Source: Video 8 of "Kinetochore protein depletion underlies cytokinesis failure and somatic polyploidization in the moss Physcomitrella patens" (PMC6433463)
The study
The authors tag conserved kinetochore proteins in the moss Physcomitrella patens, deplete several of them by inducible RNAi, and film cell division in living protonemal cells.

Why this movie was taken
To follow the end of division with a membrane dye. Top row: control line GH, the parent line expressing GFP-tubulin and histone H2B-mRFP. Middle and bottom rows: two cells of the SKA1 5'UTR RNAi line (SKA1 is an outer kinetochore component; RNAi is induced with β-estradiol). Left column: H2B-RFP (chromosomes/nuclei) and FM4-64 (lipophilic, endocytic dye used to see the cell plate), both in one channel; middle: GFP-tubulin (microtubules); right: merge, magenta and green. FM4-64 (25 µM) was added in metaphase; it bleaches and was sometimes added again in long recordings (bottom row), so brightness may jump. Chloroplasts can autofluoresce. Single focal plane, every 2 min; printed clock 00:00 to 01:00, apparently h:min. The upper two rows are black by the last frame. Scale bar 10 µm.

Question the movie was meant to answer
What happens to chromosomes, microtubules and FM4-64-labelled membrane in each cell, and does a cell plate form, when and where?

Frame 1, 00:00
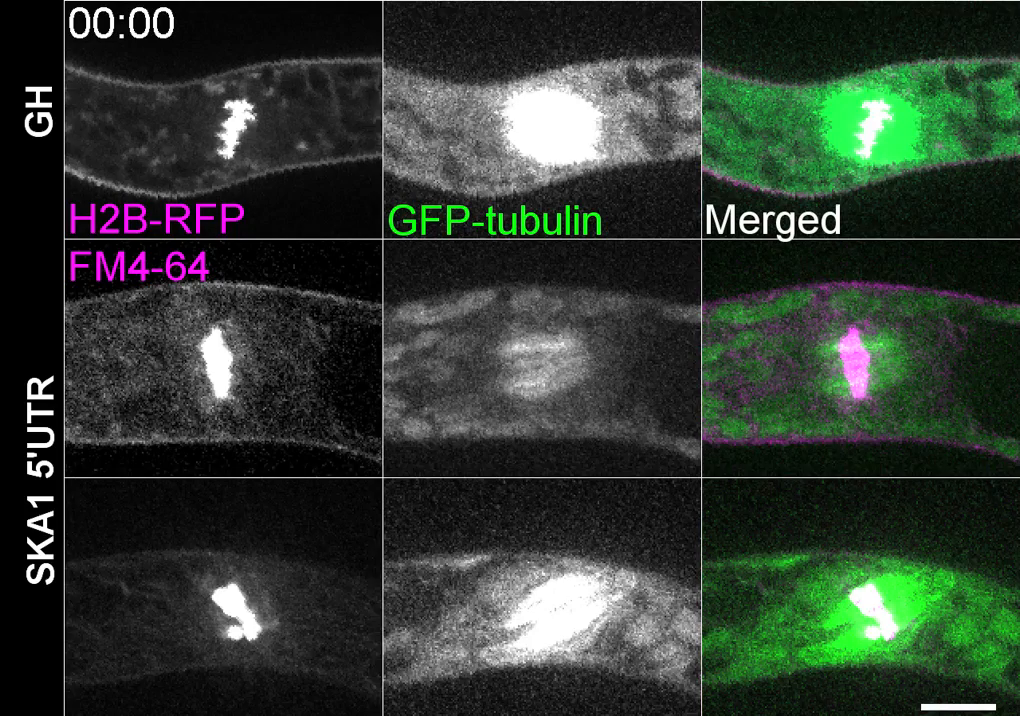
These protonemal cells are tip-growing moss filament cells in mitosis, each with a microtubule spindle lying roughly along the filament. Kinetochores couple chromosomes to spindle microtubules, and the SKA complex, known from animal cells, helps hold that attachment as microtubule ends grow and shrink. In plants, after sister chromatids separate, a phragmoplast normally assembles from microtubules between the daughter nuclei and guides vesicles to the midzone, where they fuse into a cell plate that expands to the side walls. The experiment asks whether depleting SKA1 disturbs chromosome segregation and also this membrane-building step.

All three cells are at metaphase or close to it: H2B marks condensed chromosomes gathered across the spindle middle, with no separated sister sets. The control plate is slightly ragged, but its tubulin signal is saturated, so its fibres cannot be judged. The first SKA1 RNAi cell has a compact plate crossed by distinct microtubule bundles. The second has a tilted plate and spindle, with a chromatin lump beside one end of the plate, possibly poorly aligned chromosomes, though one focal plane cannot settle this. FM4-64 outlines the plasma membrane, faintly in the second RNAi cell, and marks some internal membranes in the control; no cell plate exists yet, as expected before anaphase.

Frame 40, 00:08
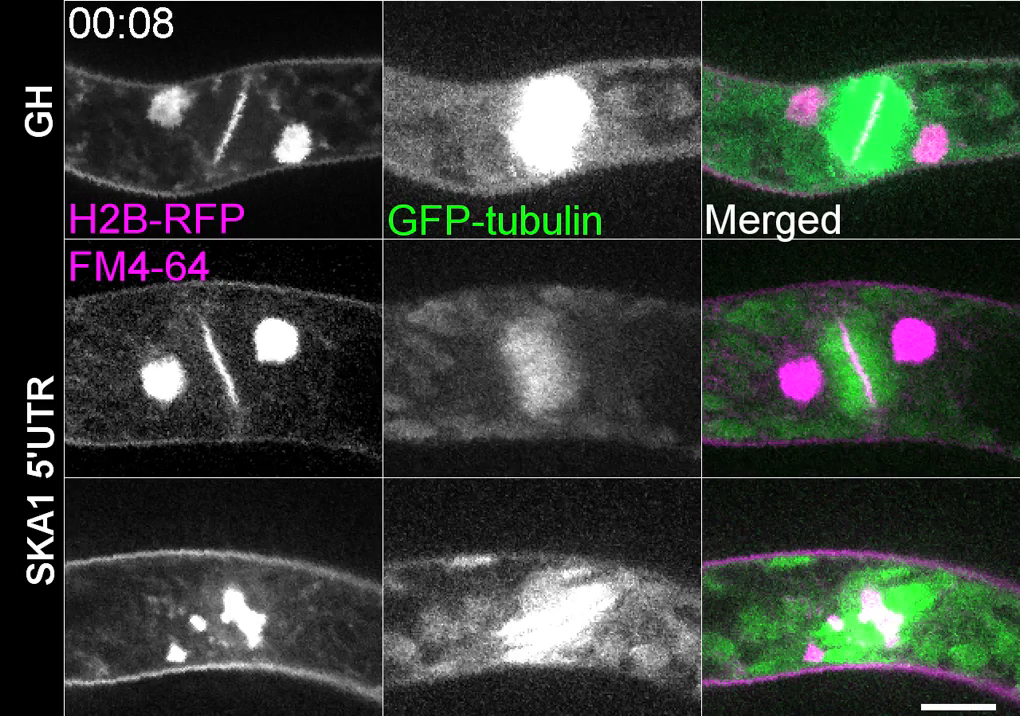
The control and first SKA1 RNAi cell pass through anaphase within about 4 minutes and begin cytokinesis, while the second RNAi cell stays in a mitotic state. Sister chromatids begin to part at 00:02, as two ragged sets still joined in places in the control and with fragments between the sets in the RNAi cell; by 00:04 both cells hold two compact masses. Tubulin then shortens along the division axis and broadens between the daughter nuclei as the spindle gives way to a phragmoplast. FM4-64 reveals a midzone plate, faint by 00:04 in the RNAi cell and by 00:06 in the control, that brightens as vesicles probably deliver and fuse membrane. By 00:08 both plates still end several micrometres short of the side walls.

In the first RNAi cell, one chromatin lump still lags at 00:04 beside the nascent plate, trailing a thin strand to one nucleus. It is gone by 00:06, when that nucleus bulges toward the plate, so it was probably drawn in.

The second RNAi cell keeps its spindle; two chromatin lumps move toward one pole while the main mass stays unsplit, supporting misalignment. Weak attachments and checkpoint delay are plausible. It has no plate, despite its brighter FM4-64 outline.

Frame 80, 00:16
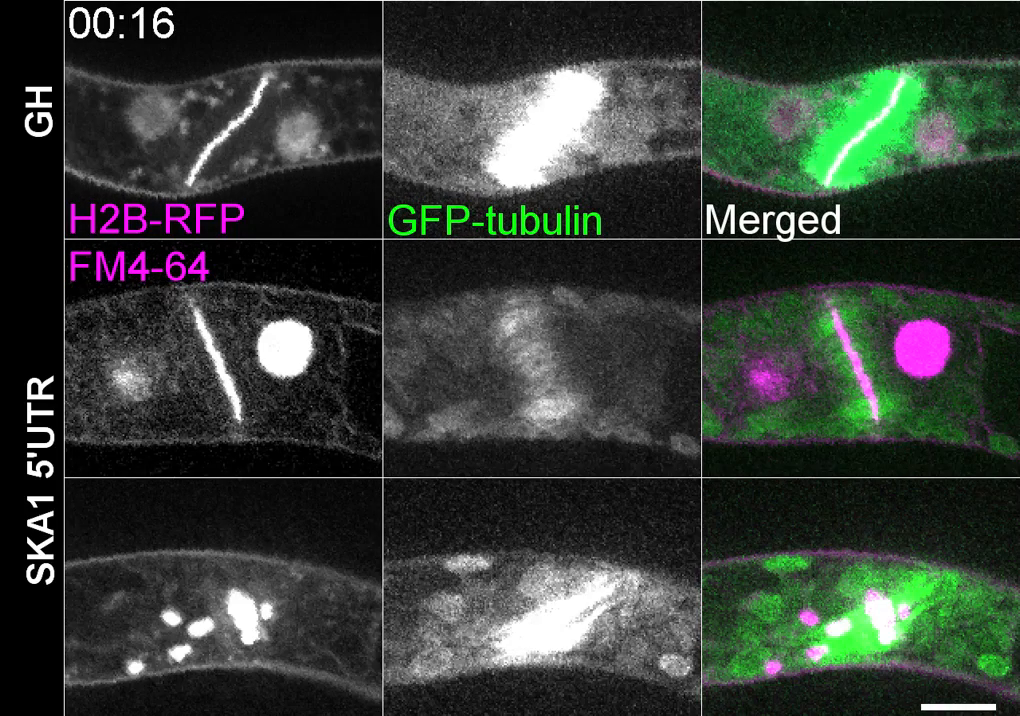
The control and first SKA1 RNAi cell extend their cell plates outward while the second RNAi cell, still in a spindle state, scatters more chromatin. In the control, the FM4-64 plate lengthens from about 11 to 19 µm and bends into a shallow S, but by 00:16 both ends still stop about 1 to 2 µm short of the side walls. Its H2B nuclei swell and dim, consistent with chromatin decondensing as nuclei re-form.

In the first RNAi cell, tubulin weakens at the phragmoplast centre and persists at its edges, as expected if microtubules disassemble behind the growing plate and vesicle delivery shifts outward. This plate also remains about 2 µm short of both walls, so its expansion keeps pace with the control. One nucleus grows round; its sister fades abruptly from 00:14, probably by leaving focus.

In the second RNAi cell, the spindle narrows into dense bundles. Another lump leaves the main chromatin mass by 00:14, and by 00:16 several lie toward one pole and a small one on the opposite side. This could be further alignment failure or the start of disordered anaphase. No plate has formed.

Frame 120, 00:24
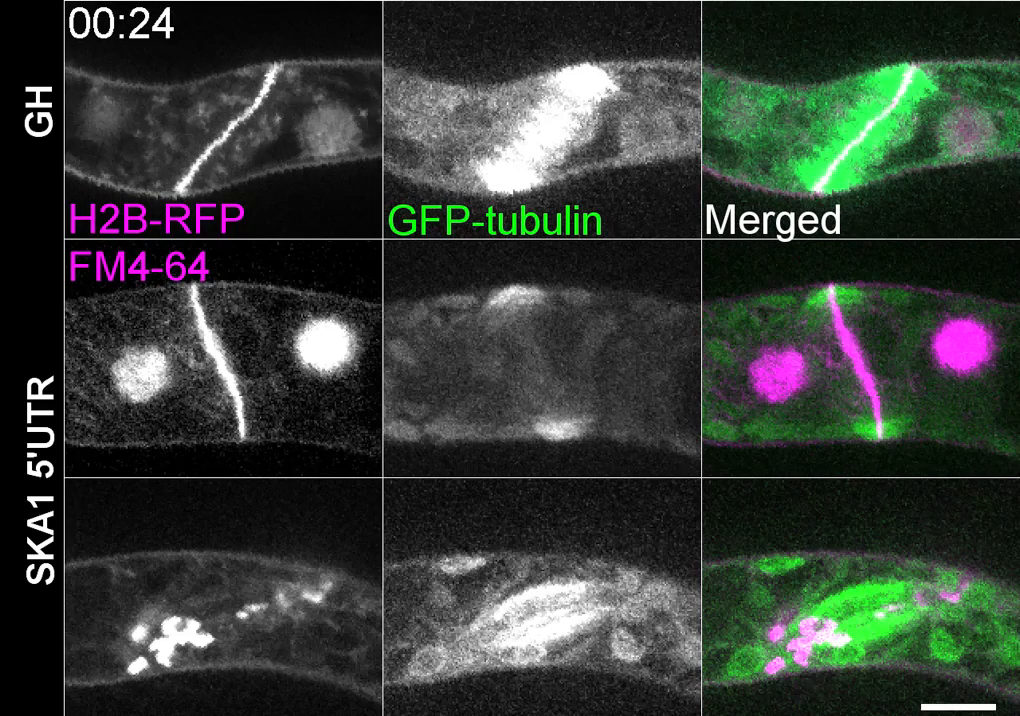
The second SKA1 RNAi cell finally enters a disordered anaphase, about 20 minutes after the other two. Its main chromatin mass stays together through 00:20, so the scattering at 00:16 was more likely alignment failure than anaphase. By 00:22 the mass is strung along the spindle. By 00:24 most chromatin in this plane is clumped toward one pole, with a thin trail of fragments toward the other. Weak kinetochore attachments could produce this uneven split after a checkpoint delay, though chromatin may lie out of focus. Spindle bundles persist, and no FM4-64 plate has formed.

Both dividing cells complete their plates across this plane at similar times. The first RNAi cell's plate reaches both side walls at 00:20 to 00:22. Its phragmoplast has emptied centrally, leaving microtubules only at the plate margins, where fusion with the parental membrane is probably finishing. The faded nucleus returns by 00:20, consistent with a focus change.

The control plate reaches one wall by 00:20 and the other by 00:24. Its S-bend partly relaxes as it attaches, while its phragmoplast begins thinning centrally. In both dividing cells, the nuclei move farther apart.

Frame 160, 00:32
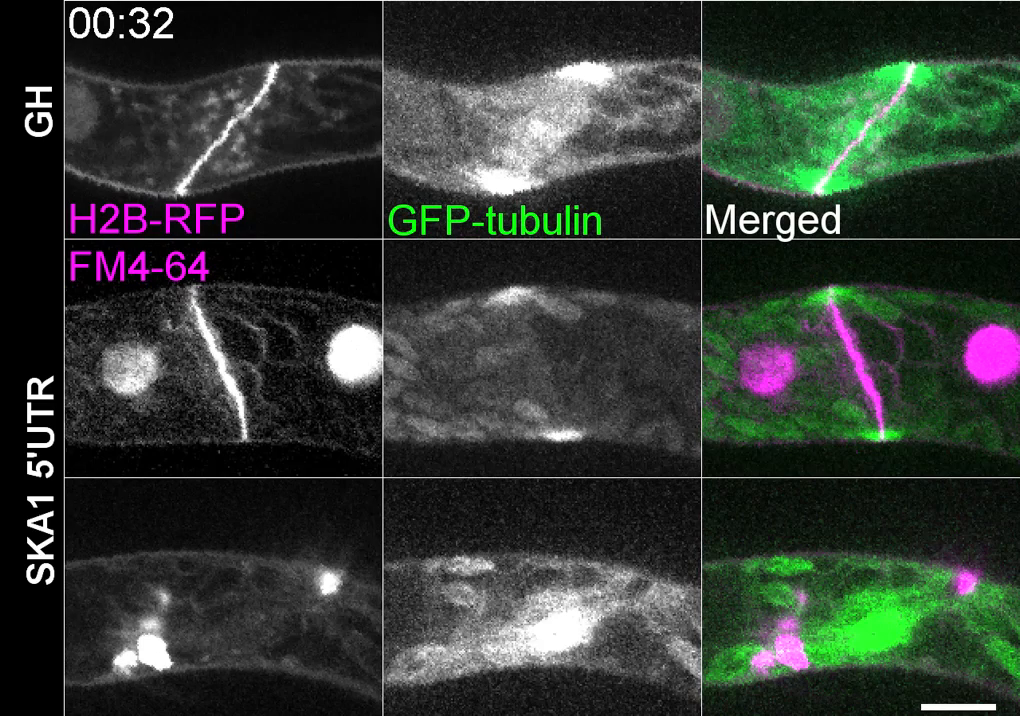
The second SKA1 RNAi cell completes its unequal chromatin separation and moves toward mitotic exit without building a visible cell plate. Its chromatin gathers into a large clump at one pole and a much smaller one at the other by 00:26, but separation is not clean: chromatin remains midway between the poles at 00:26 and 00:28. A fragment lies close to the larger clump by 00:30 and is no longer distinct at 00:32, so it probably joined it or left focus. Meanwhile the long spindle bundles merge into a compact tubulin mass between the clumps, probably a phragmoplast-like array. Yet FM4-64 shows no plate about 10 minutes after chromatin first spread at 00:22, whereas the other cells had one within 2 to 4 minutes of sisters starting to part. Lingering chromatin may obstruct the midzone, or microtubules may be failing to organize vesicle delivery or fusion.

The control phragmoplast now clears centrally and persists at the walls, a stage the first RNAi cell had reached by 00:20. That RNAi cell's remnants shrink further, while FM4-64 appears on thin internal membranes, probably endocytic or vacuolar. Daughter nuclei keep moving away from both plates.

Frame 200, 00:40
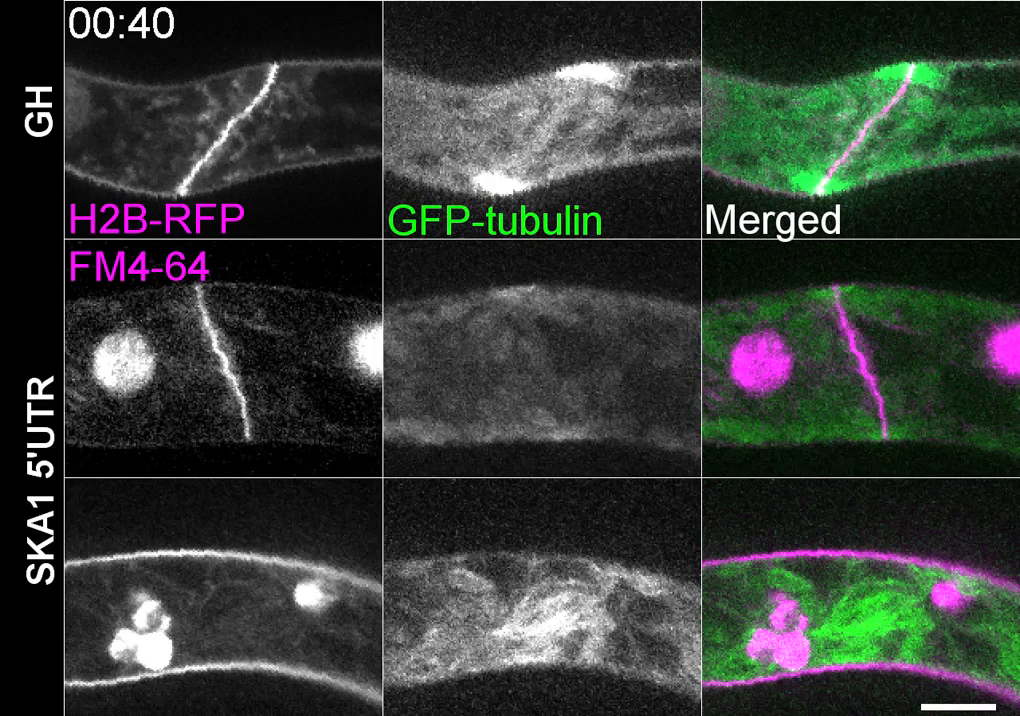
The second SKA1 RNAi cell exits mitosis with its chromatin in separate, unequal masses and still shows no cell plate. Its larger chromatin group changes from a chain of lumps into a rounded cluster with one hollow-looking lobe by 00:38 to 00:40, and the small opposite mass rounds up. Nuclear envelopes are probably forming around scattered chromosome groups, giving a lobed nucleus or micronuclei. Between them, the compact tubulin mass loosens into a broad, fibrous array without a clear midline gap, so microtubules persist but may not be organizing plate assembly. FM4-64 was probably re-added by 00:40, since the plasma membrane brightens abruptly. Faint dye alone therefore becomes a weaker explanation for the missing plate, although new dye may need minutes to reach internal membranes.

The first RNAi cell loses nearly all its phragmoplast remnants, while its plate persists as a thin, slightly wavy partition. The control retains compact microtubule remnants at both walls, so its phragmoplast disassembly is still finishing.

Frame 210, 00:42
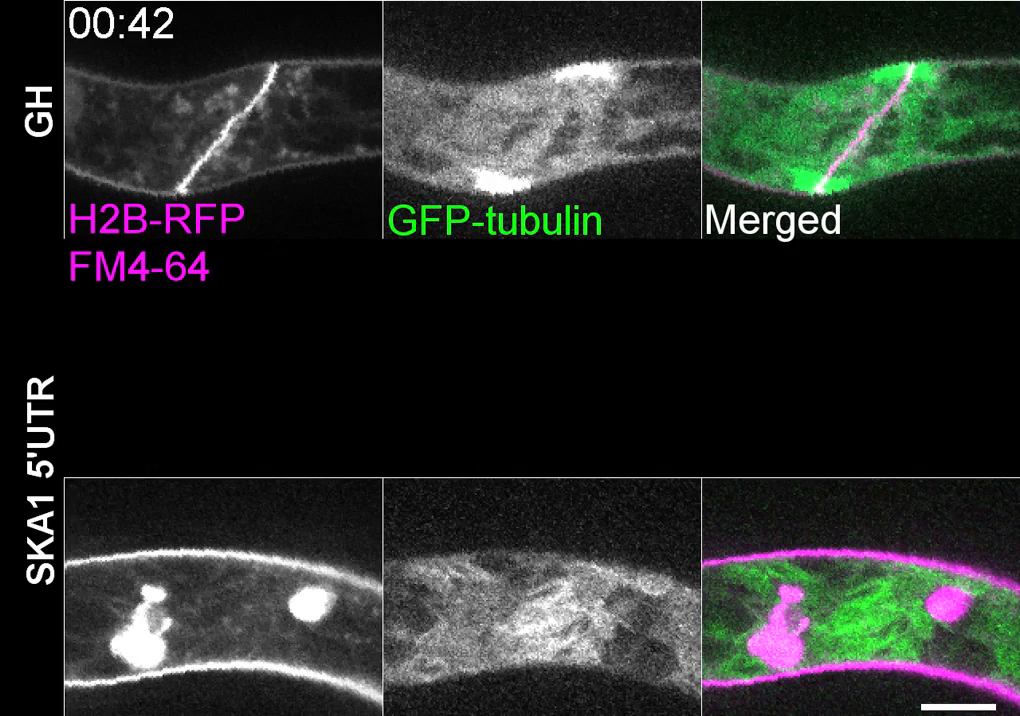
The second SKA1 RNAi cell continues to rebuild nuclei without partitioning its cytoplasm. Its smaller chromatin mass looks larger and rounder, consistent with a nucleus swelling as chromatin decondenses, though a focus shift could contribute. The larger group stays irregular, a big mass joined to small lobes around a gap, so the missegregated chromosomes have not merged into one round nucleus in this plane. Between them, the tubulin array is somewhat dimmer and still fibrous, with no clear midzone; it is probably disassembling slowly. The plasma membrane remains brightly stained by FM4-64, yet no plate crosses the cell about 18 minutes after anaphase became clear, which makes simple delay less likely.

The control changes little: its plate spans the cell and microtubule remnants persist at both walls, while FM4-64 marks internal membranes near the plate, probably endocytic. The first RNAi cell's recording has ended; it was last seen with a complete plate, so the SKA1 RNAi cells differ in outcome.

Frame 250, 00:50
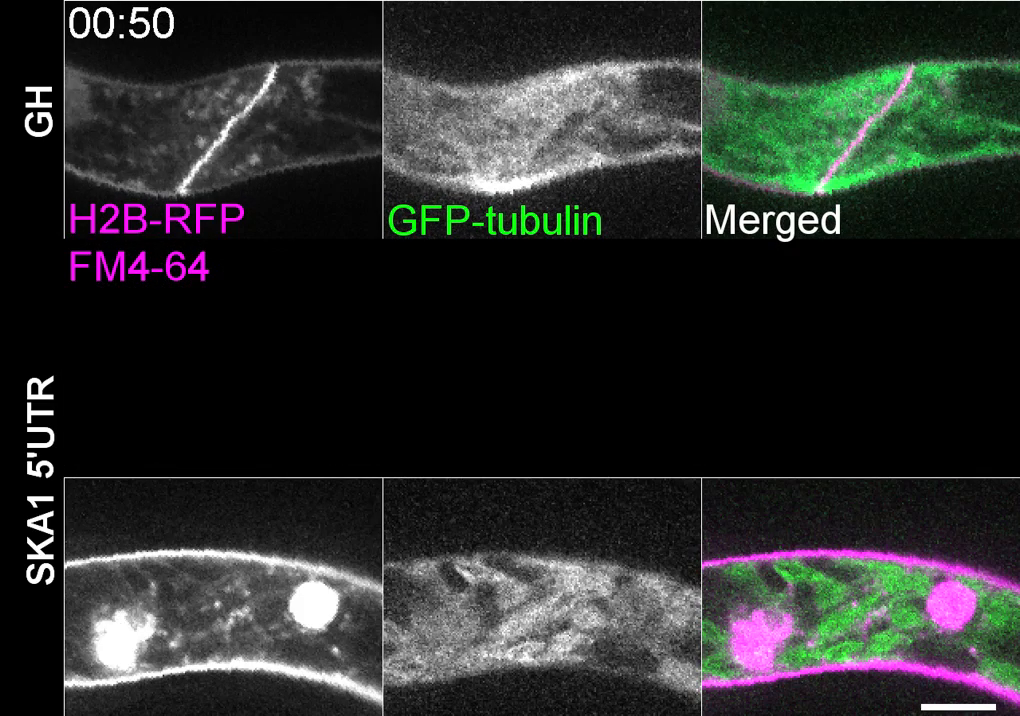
The second SKA1 RNAi cell moves further into interphase as one undivided compartment, and its internal membranes now take up FM4-64. Puncta become obvious between the nuclei from 00:44, with a loose group near the midzone at 00:50, probably endosomes or trans-Golgi network filling with endocytosed dye. Dye is therefore reaching internal membranes, yet no continuous plate has formed about 26 minutes after anaphase became clear. The puncta could also include plate-bound vesicles that fail to fuse; chromatin fragments share this channel.

The smaller nucleus swells and rounds mainly by 00:46, when its H2B area is about 32 µm² against 14 µm² at 00:40, and then changes little. The larger chromatin group loses its distinct lobes, blurs and shifts about 3 µm away from the midzone by 00:50, so lobes may be merging or leaving focus. The tubulin array between them fades until little fibrous signal remains beyond oval bodies that are probably autofluorescent chloroplasts, offering little to guide vesicles.

The control moves toward the end of cytokinesis: one wall remnant of its phragmoplast has largely faded, while the other weakens but persists. Fine cytoplasmic fibres become visible beside an intact plate, consistent with an interphase network.

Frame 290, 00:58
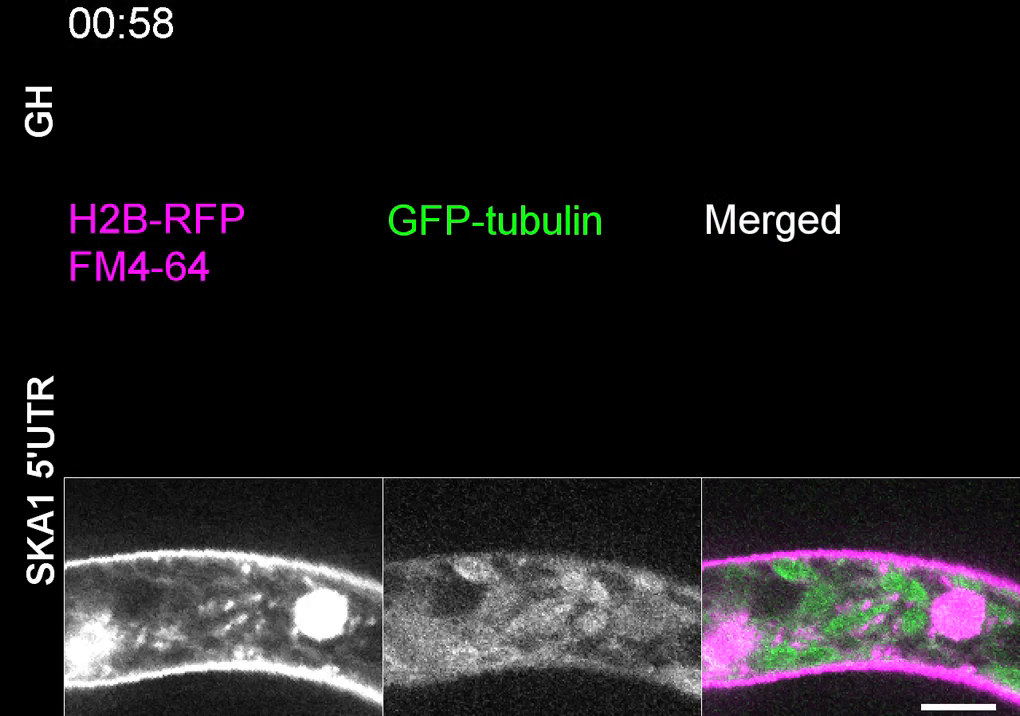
The second SKA1 RNAi cell remains a single compartment with two unequal nuclei, and its endocytosed membrane does not condense into a plate. FM4-64 puncta stay numerous, spread through the cytoplasm between the nuclei as spots and short streaks, while diffuse internal dye rises. This favours endosomes or trans-Golgi compartments over a late-starting plate, about 34 minutes after anaphase became clear. The larger, irregular nucleus shifts farther from the midzone and blurs, perhaps partly leaving focus, while the smaller stays round. A dye- and tubulin-excluding space, probably a vacuole, opens beside the larger nucleus by 00:58.

The GFP-tubulin channel shows no phragmoplast, only diffuse signal and oval bodies that are probably chloroplasts. With no array left to guide vesicles, rescue of cytokinesis looks unlikely.

In the control, the last tubulin patch at one wall fades between 00:52 and 00:56, more than half an hour after the plate first touched a wall, so phragmoplast remnants far outlast plate expansion. Another round, dye- and tubulin-excluding space, probably also a vacuole, appears beside its intact plate before the recording ends.

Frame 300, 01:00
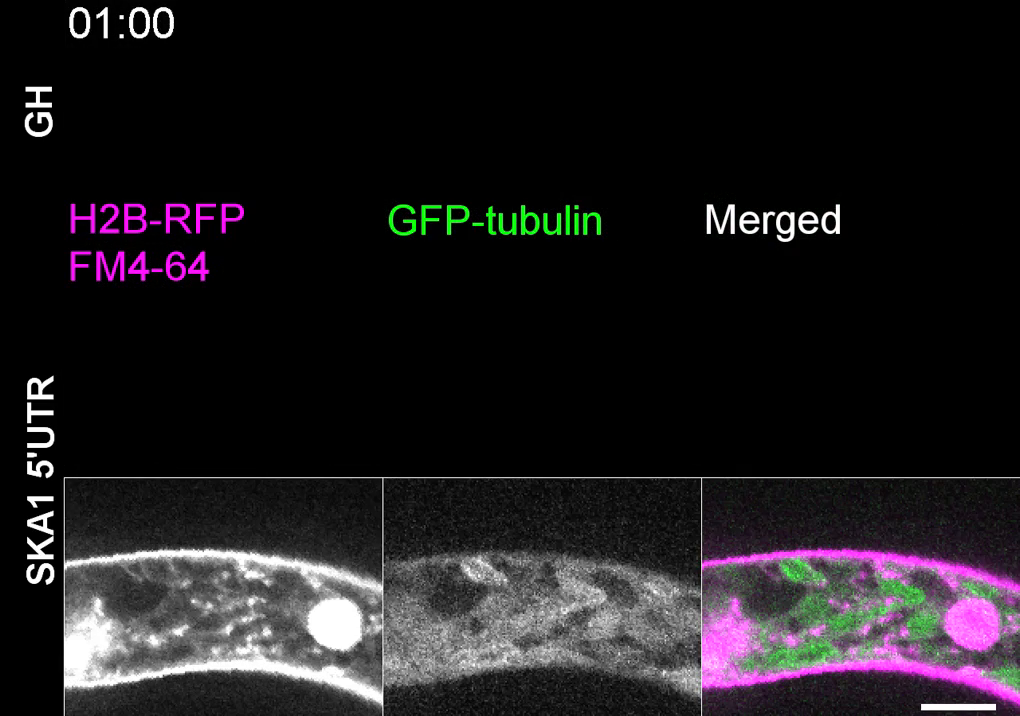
The second SKA1 RNAi cell ends the recording as one undivided compartment with two nuclei, still without a cell plate about 36 minutes after anaphase became clear. FM4-64 puncta rearrange within 2 minutes and now form a loose band reaching toward both side walls. They remain separate spots, and such quick reshuffling fits motile endosomes or trans-Golgi compartments better than a fusing plate. GFP-tubulin shows no phragmoplast that could gather them.

The rounded nucleus shifts roughly 2 µm farther from the midzone, so nuclear positioning probably continues without a partition. The other nucleus remains blurred, with the probable vacuole beside it.

Across the movie, plate failure accompanies prolonged mitosis and chromatin that stays between the poles from 00:22 to 00:30, while the RNAi cell whose chromatin lagged only at 00:02 to 00:04 completed its plate. Companion recordings from the same study report that rule: lagging for 4 minutes or less is tolerated, 6 minutes or more ends in failure, in CENP-A as well as SKA1 RNAi. That favours persistent midzone chromatin, or missegregation generally, over a SKA1-specific membrane role, although it is a correlation and two cells cannot prove cause.

